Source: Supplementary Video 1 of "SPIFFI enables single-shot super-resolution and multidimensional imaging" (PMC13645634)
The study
The authors develop SPIFFI, a fluorescence microscopy method. Emitted light is split into four images, each recording a different linear polarization, on one camera. Intensity differences between the four images are used computationally to reconstruct an image from a single exposure. They test it on beads, DNA nanorulers and fixed and live COS-7 cells.

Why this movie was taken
It explains the working principle. It opens with a title card and is an edited presentation, so some frames may be text or diagrams. The caption says it covers image contrast in the linearly polarized channels and the workflow. The last frame has two panels, SPIFFI (top) and Widefield (bottom), a clock at 6000 ms and a 2 µm scale bar. Colours appear to be false-colour intensity. In this paper, widefield means the sum of the four channels. The sample is not named in the caption or these frames; it is probably fluorescently labelled microtubules in COS-7 cells, but whether fixed or live is unsure. Whether both panels show the same area is also unsure.

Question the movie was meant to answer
How does image contrast compare between polarization channels, and how does the reconstruction compare with widefield?

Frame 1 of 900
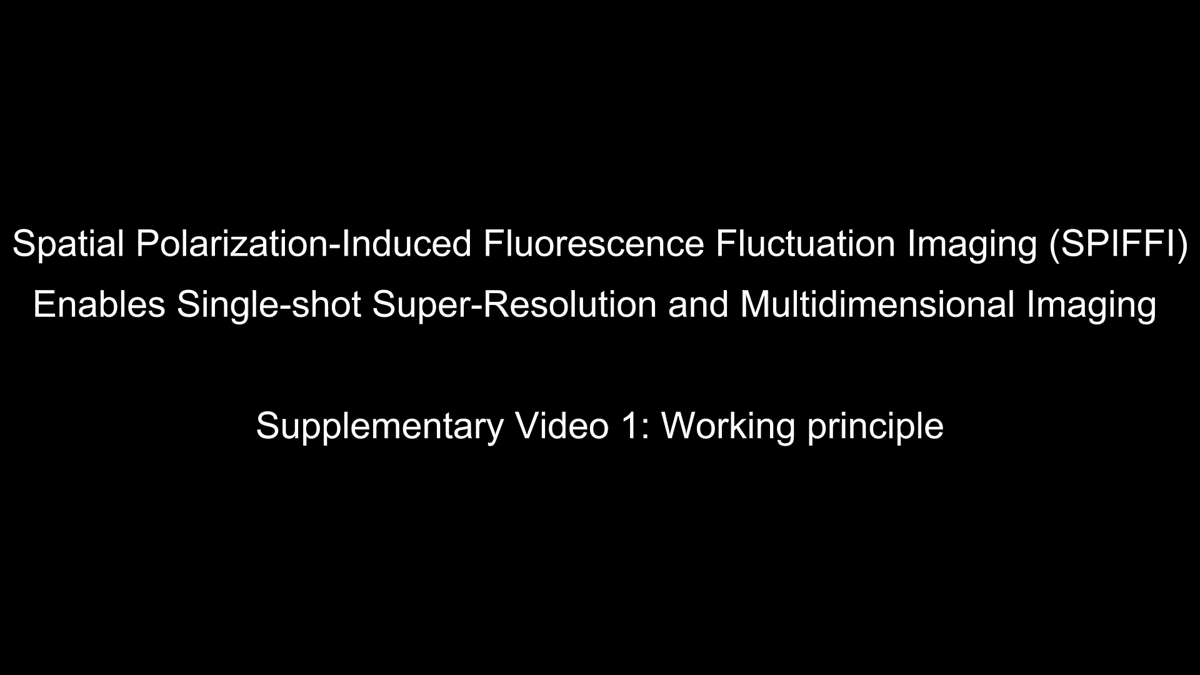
The system is probably the microtubule network of COS-7 cells, a flat monkey-kidney line, although the sample is not named and may be fixed or live. From other work, microtubules are hollow tubes about 25 nm wide, built from α/β-tubulin dimers. They carry motor-driven cargo and help organise the cytoplasm, and in living cells they switch between growth and shrinkage at their ends. Where they cross or run side by side, their spacing often falls below the diffraction limit of roughly 200–250 nm, so ordinary fluorescence merges them.

The experiment probes the fluorophores attached to the structure. Each emits as a dipole, so its light divides unequally among four linear polarization channels according to its orientation, unless it tumbles much faster than its nanosecond excited-state lifetime. Neighbouring dyes held at different angles should therefore differ in relative brightness between channels, and SPIFFI uses those differences from one exposure to separate them. A single shot also avoids waiting for dyes to blink while filaments move.

No cell or filament is visible yet: this frame is a title card announcing the "working principle", so filament arrangement, dye orientation and any dynamics remain unknown, and it offers no baseline for judging later change.

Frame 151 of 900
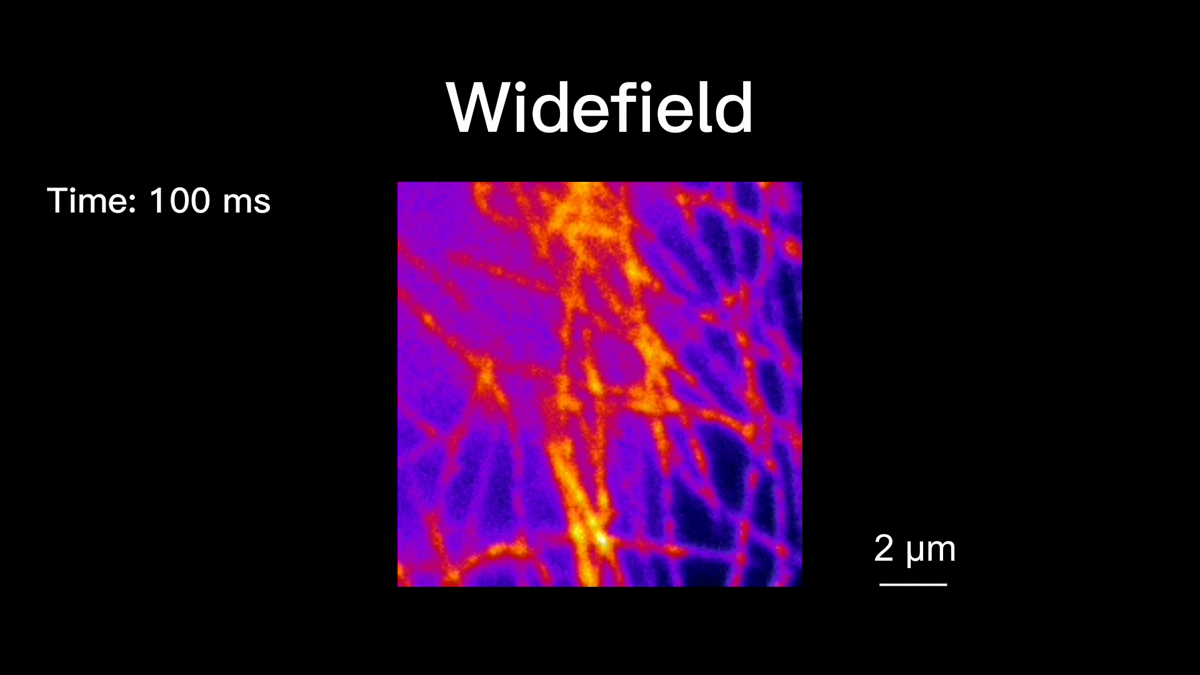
The cell holds a dense network of long, gently curved filaments that cross and gather into a thick tract. This supports the microtubule reading, although no label confirms it. In flat cells like COS-7, such tracts typically serve as transport tracks. The tract and many crossings are brightest, most simply because several filaments add their dye signal within one diffraction-limited spot, so brightness there need not mean more label per filament. Single strands look a few hundred nanometres wide, roughly ten times a real microtubule, and close neighbours in the tract merge.

The haze on one side of the tract is probably out-of-focus filaments in a thicker part of the cell or unbound label, while the dark gaps on the other side suggest thinner or emptier cytoplasm.

This widefield view sums the polarization channels, so dye orientation is hidden. At 100 ms it is the first filament view, so motion cannot be judged; a microtubule growing at a typical 10 µm/min would add under 20 nm in that time.

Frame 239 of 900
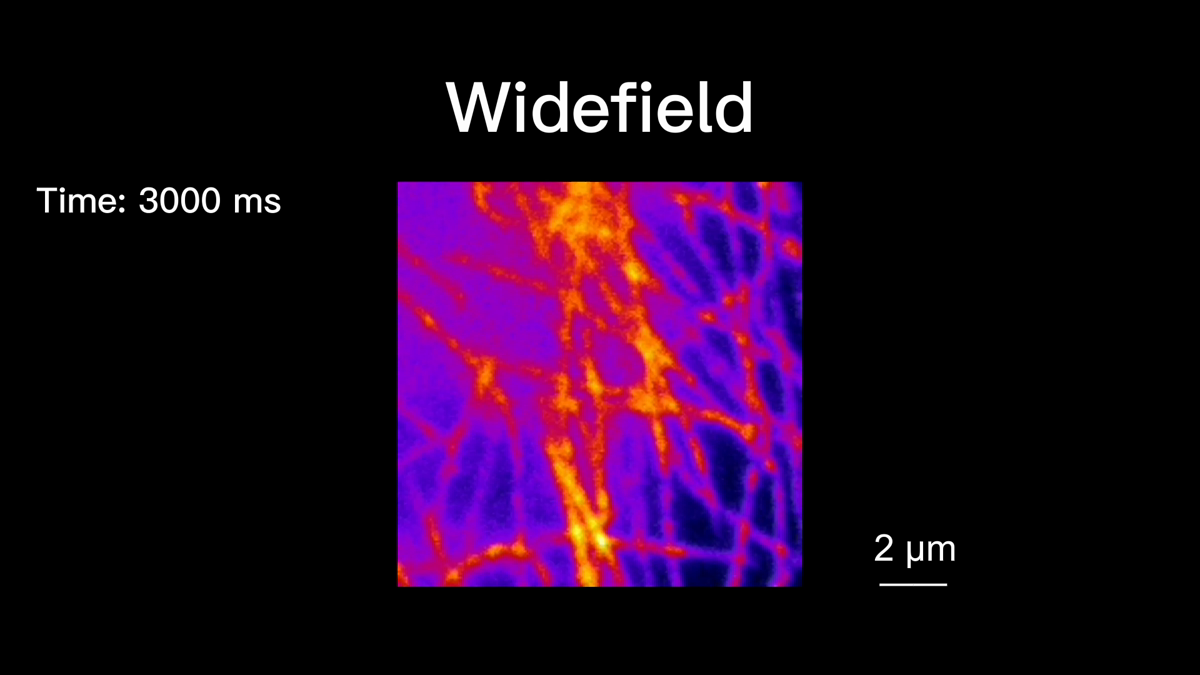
The filament network holds its arrangement over these 2.9 s: the thick tract, the crossings and the finer strands in the thinner cytoplasm stay in place, with no clear growth, shrinkage, sliding or breakage. Slight differences in the brightest part of the tract are too close to frame-to-frame noise to count as filament movement.

This interval is a better test than the first 100 ms. A microtubule growing at 10 µm/min would add about 0.5 µm, roughly two diffraction widths, so an isolated growing end should have shown. The stillness fits a fixed cell, but also a live one whose microtubules are paused, stabilised (some live tubulin dyes are taxane-based and do this) or have their ends hidden in the crowded tract.

The dyes show no obvious bleaching, although display scaling could hide a modest loss. If the structure is truly steady, later differences between polarization channels would more likely reflect dye orientation than filament movement.

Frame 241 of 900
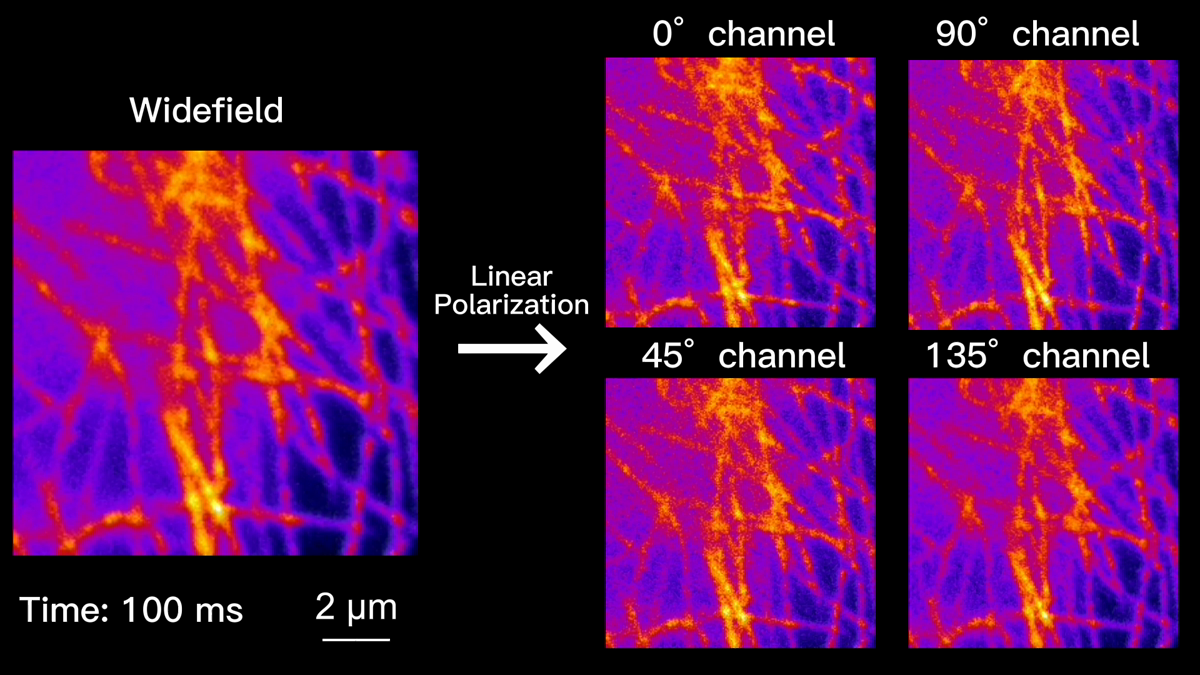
The filaments stand out differently in different polarization channels according to the direction they run, but mainly through sharpness, so this does not show that their dyes share a preferred orientation. The strand crossing the tract and the one near its lower end are crisper at 0°, while the tract's long strands are crisper and better separated at 90°. The 45° and 135° views look intermediate.

The four images come from one exposure, so filament movement cannot explain the contrast. Ordered dyes would be expected to make whole filaments brighter or dimmer between channels. In other work, phalloidin dyes on actin lie roughly along the filament, whereas GFP on tubulin gives dipoles mostly perpendicular to the microtubule (PMC6795901), so the label matters and it is not named here. The rival cause is optical: through a high-aperture lens, a polarized channel's blur is generally stretched along its own axis, which would sharpen strands running parallel to it even if the dyes tumble freely.

The contrast is modest, and separate display scaling and fewer photons per channel limit the comparison. The clock is back at 100 ms, so this replays the same network and says nothing new about its dynamics.

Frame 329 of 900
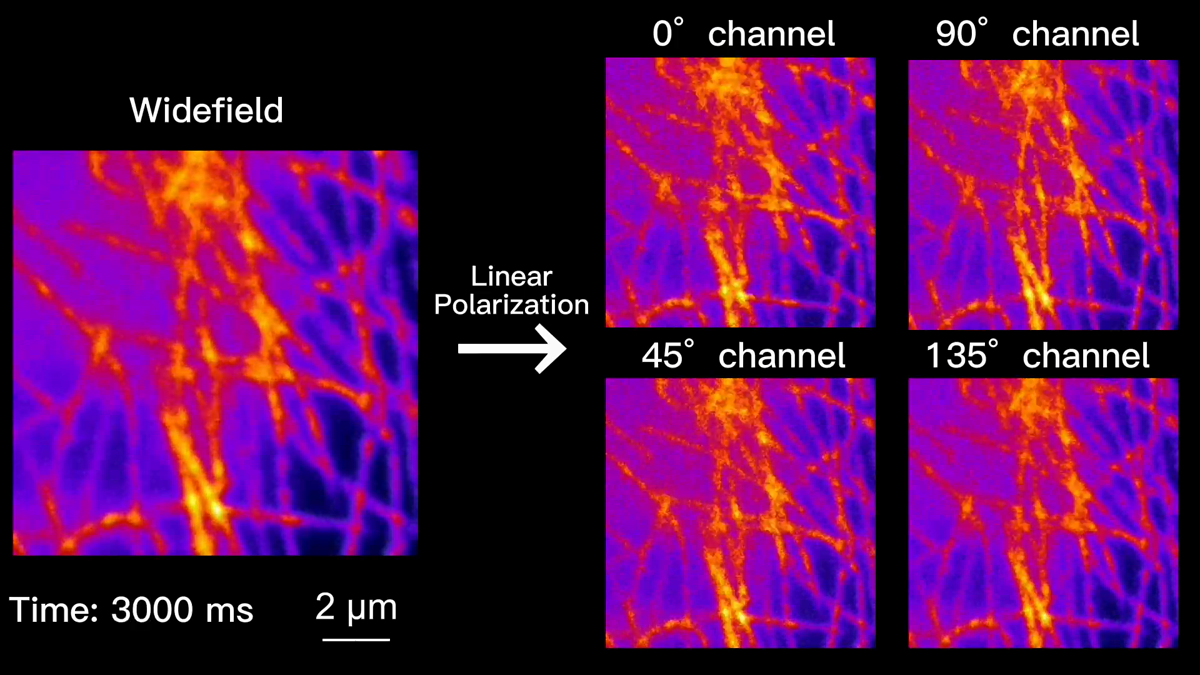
The filaments keep their channel-dependent contrast for the whole 2.9 s: the tract's long strands stay better separated at 90° and the crossing strands clearer at 0°, so the difference is not photon noise from one exposure. Averaged over the series, strands running close to the 0° or 90° axis are about a fifth narrower in the parallel channel than in the perpendicular one. Their fitted total light hardly differs, and strands along 90° show no excess at 90°.

That pattern fits direction-dependent blur better than strongly ordered dyes. Dyes held at a fixed angle on the lattice should shift total light with filament direction, even after averaging over many wobbling molecules. Weak ordering could still hide beneath the false-colour scaling and the crowded background. Rotating the sample or using randomly oriented dyes would separate the two.

The network shows no clear growth, shrinkage or sliding, but this replays the earlier 100–3000 ms, so it does not settle whether the cell is fixed or live.

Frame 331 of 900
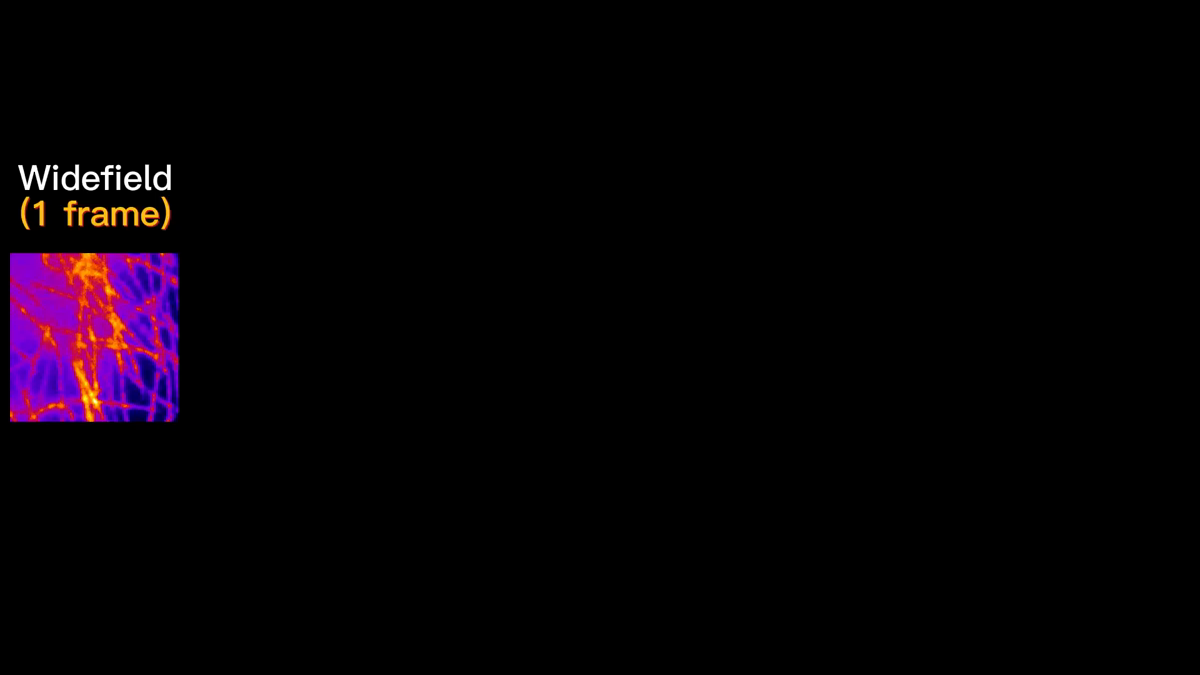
The filament network shows no biological change here: the same tract, crossings and fine strands reappear as a single widefield exposure, now the starting point of the workflow. The channel views are gone and no clock is shown, so this frame adds nothing about dye orientation or filament dynamics, and it leaves fixed versus live open.

The "1 frame" label matters for what a living cell would allow. If one exposure lasts about 100 ms, which the earlier clock suggests but does not prove, a microtubule growing at a typical 10 µm/min would add only about 17 nm. Motors sliding or bending a filament at around 1 µm/s could shift it by about 100 nm, enough to blur fine detail. Methods that combine many exposures would collect more such movement. Here the summed light still merges neighbouring strands in the tract, so their true number and spacing remain unknown.

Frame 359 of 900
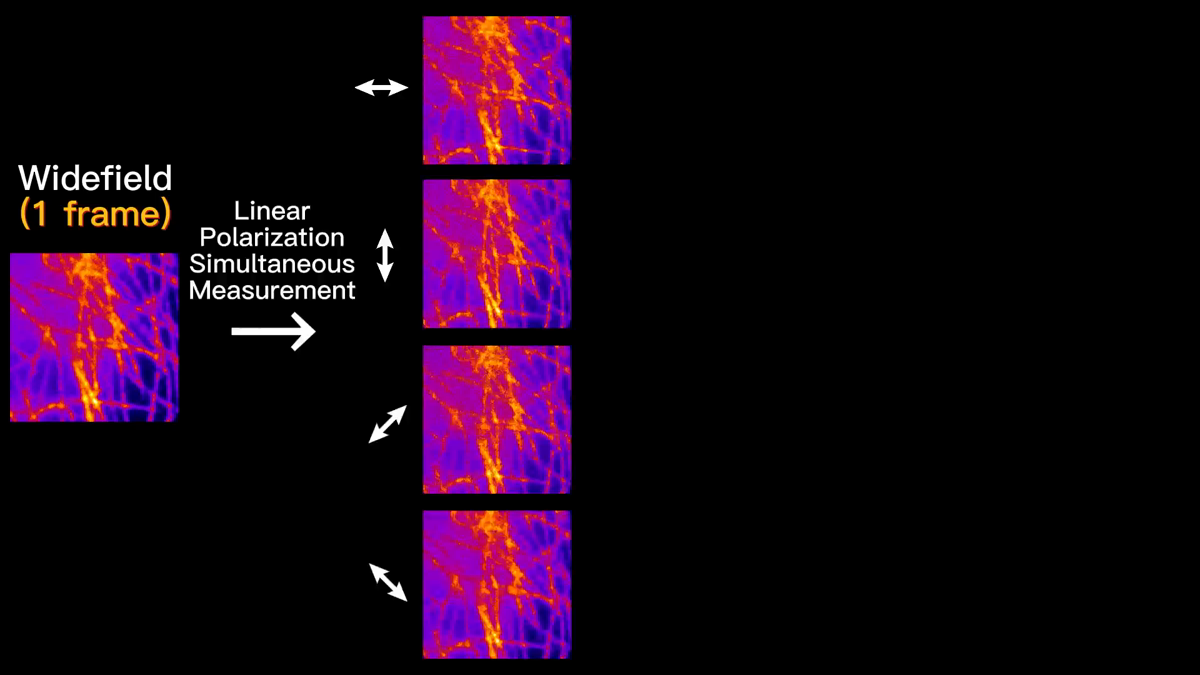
The filaments' channel contrast can now be compared with a drawn axis: strands lying close to an arrow's direction stand out best in that view. The strands crossing the tract are clearest beside the horizontal arrow, while the tract's long strands separate best beside the vertical one. If the arrows mark the transmitted polarization, strands are sharpest in the channel parallel to them.

This does not show that the dipoles lean along the filament. In high-aperture microscopes, a polarized channel's blur is generally stretched along its own axis, so even freely tumbling dyes would leave strands parallel to that axis sharper. The preceding series showed narrower strands in the parallel channel without clearly more total light, which favours this optical cause over ordered dyes. Separate display scaling leaves room for weak ordering.

The network itself shows no rearrangement: these are simultaneous views of the same filaments, so they add nothing about growth, sliding or fixed versus live.

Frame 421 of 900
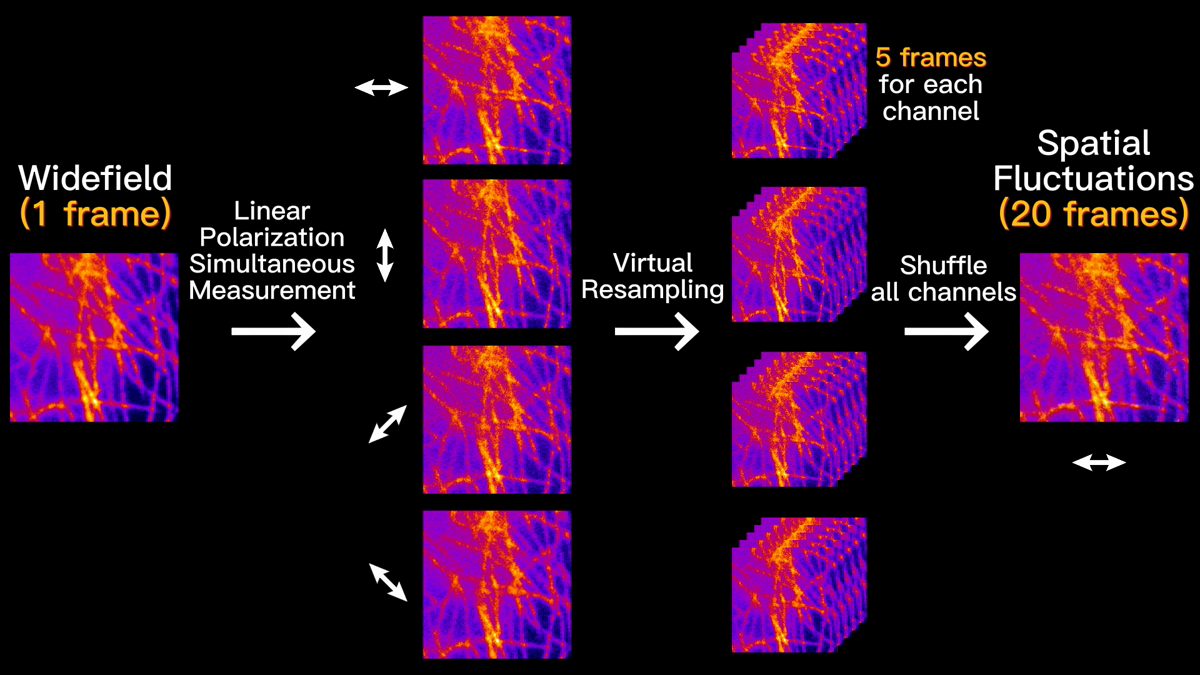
The filaments and their dyes do nothing new here: one exposure's light is turned into 20 images, five from each polarization channel, and shuffled. Any flicker between these images is therefore not dye blinking, and their order says nothing about filament growth or sliding.

In fluctuation methods such as SOFI, independently blinking dyes supply the differences that separate close neighbours. Here the differences must come from the four channels, through how the dyes' light divides among them, through blur that points a different way in each, or both. The five virtual copies add no measurement of orientation; how they are made is not stated, but they probably redistribute the recorded signal. The first shuffled image, marked with the horizontal arrow, keeps the tract and crossing strands but looks grainier, which fits resampled noise rather than broken filaments.

Two strands in the tract whose dyes share the same average orientation would vary together, so orientation alone might separate them poorly.

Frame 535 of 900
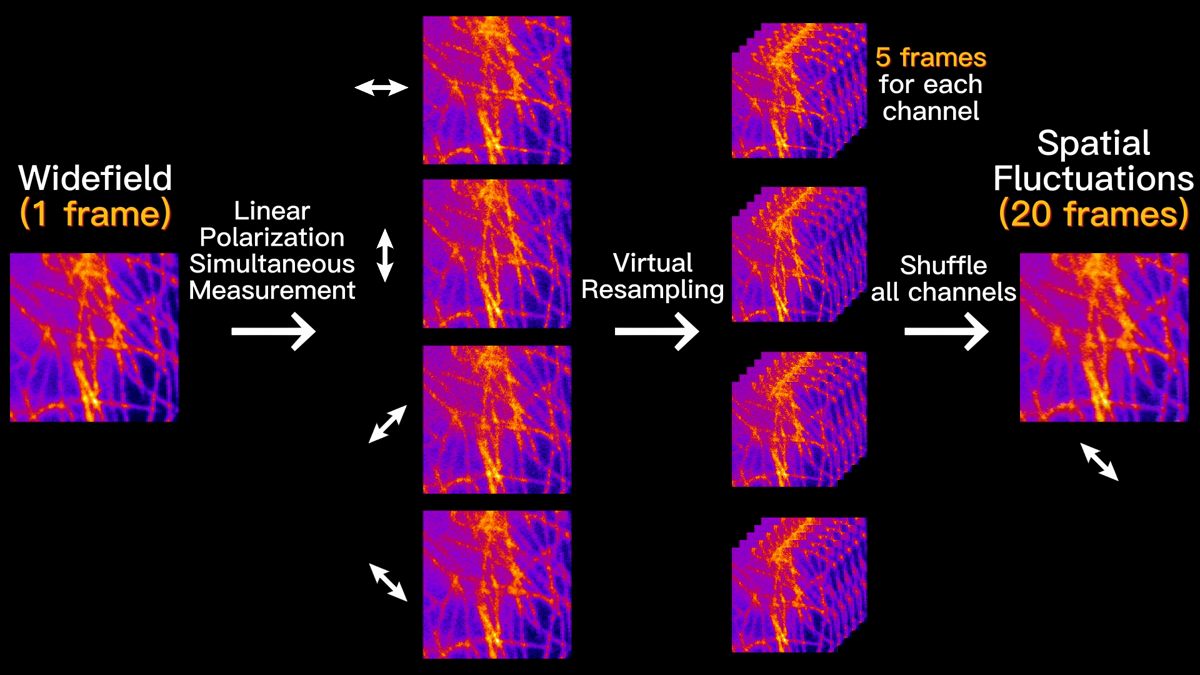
The filaments stay where they are while their apparent sharpness switches with the polarization channel being shown. The tract's long strands separate clearly in some images and partly merge in others, where strands crossing the tract become more distinct. Each appearance returns at about the same point of every cycle, so the change is not growth, sliding or bending, and it says nothing about fixed versus live.

The arrow is not a perfect guide to the channel. In the first cycle the image beside the vertical arrow has the tract's strands merged and the next one, beside a diagonal arrow, has them separated; in the following four cycles the separated view sits beside the vertical arrow. The two images were probably swapped in the first cycle, so that pair should not be used to judge dye angle.

The tract stays among the brightest structures in every view, even where its strands merge. Strongly aligned dyes should dim in the unfavourable channel, so this leans toward weakly ordered dyes plus blur stretched along each polarization axis, although separate display scaling could hide dimming.

The haze beside the tract varies less, as expected if out-of-focus or freely tumbling label dominates it, so a fluctuation analysis would probably suppress it.

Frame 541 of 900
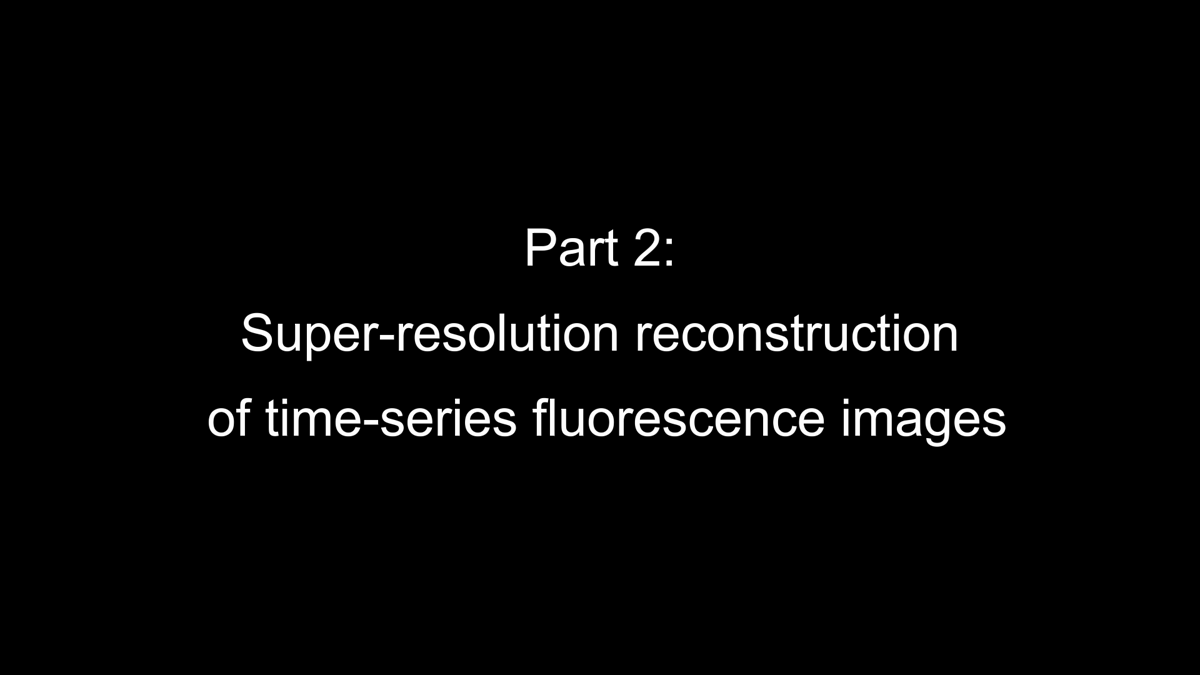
The filaments are out of view, so the network shows no biological change here: a title card ends the workflow and announces reconstruction of a time series. Fixed versus live stays open, and ordered dyes remain unproven because direction-dependent blur explains the contrast at least as well.

A time series could test what one exposure cannot. If the cell is alive and its microtubules are dynamic, a tip growing at a typical 10 µm/min would advance about 0.5 µm in 3 s, the length of record shown so far, and a shrinking one usually goes faster. Motors could also bend or slide filaments sideways. Such movement should continue in one direction over several exposures and appear in the summed widefield light as well as in the reconstruction.

In a fixed cell, filaments should hold their paths while only photon noise varies. A strand that breaks, beads or splits for a single reconstructed exposure would therefore more likely reflect noise than tubulin loss.

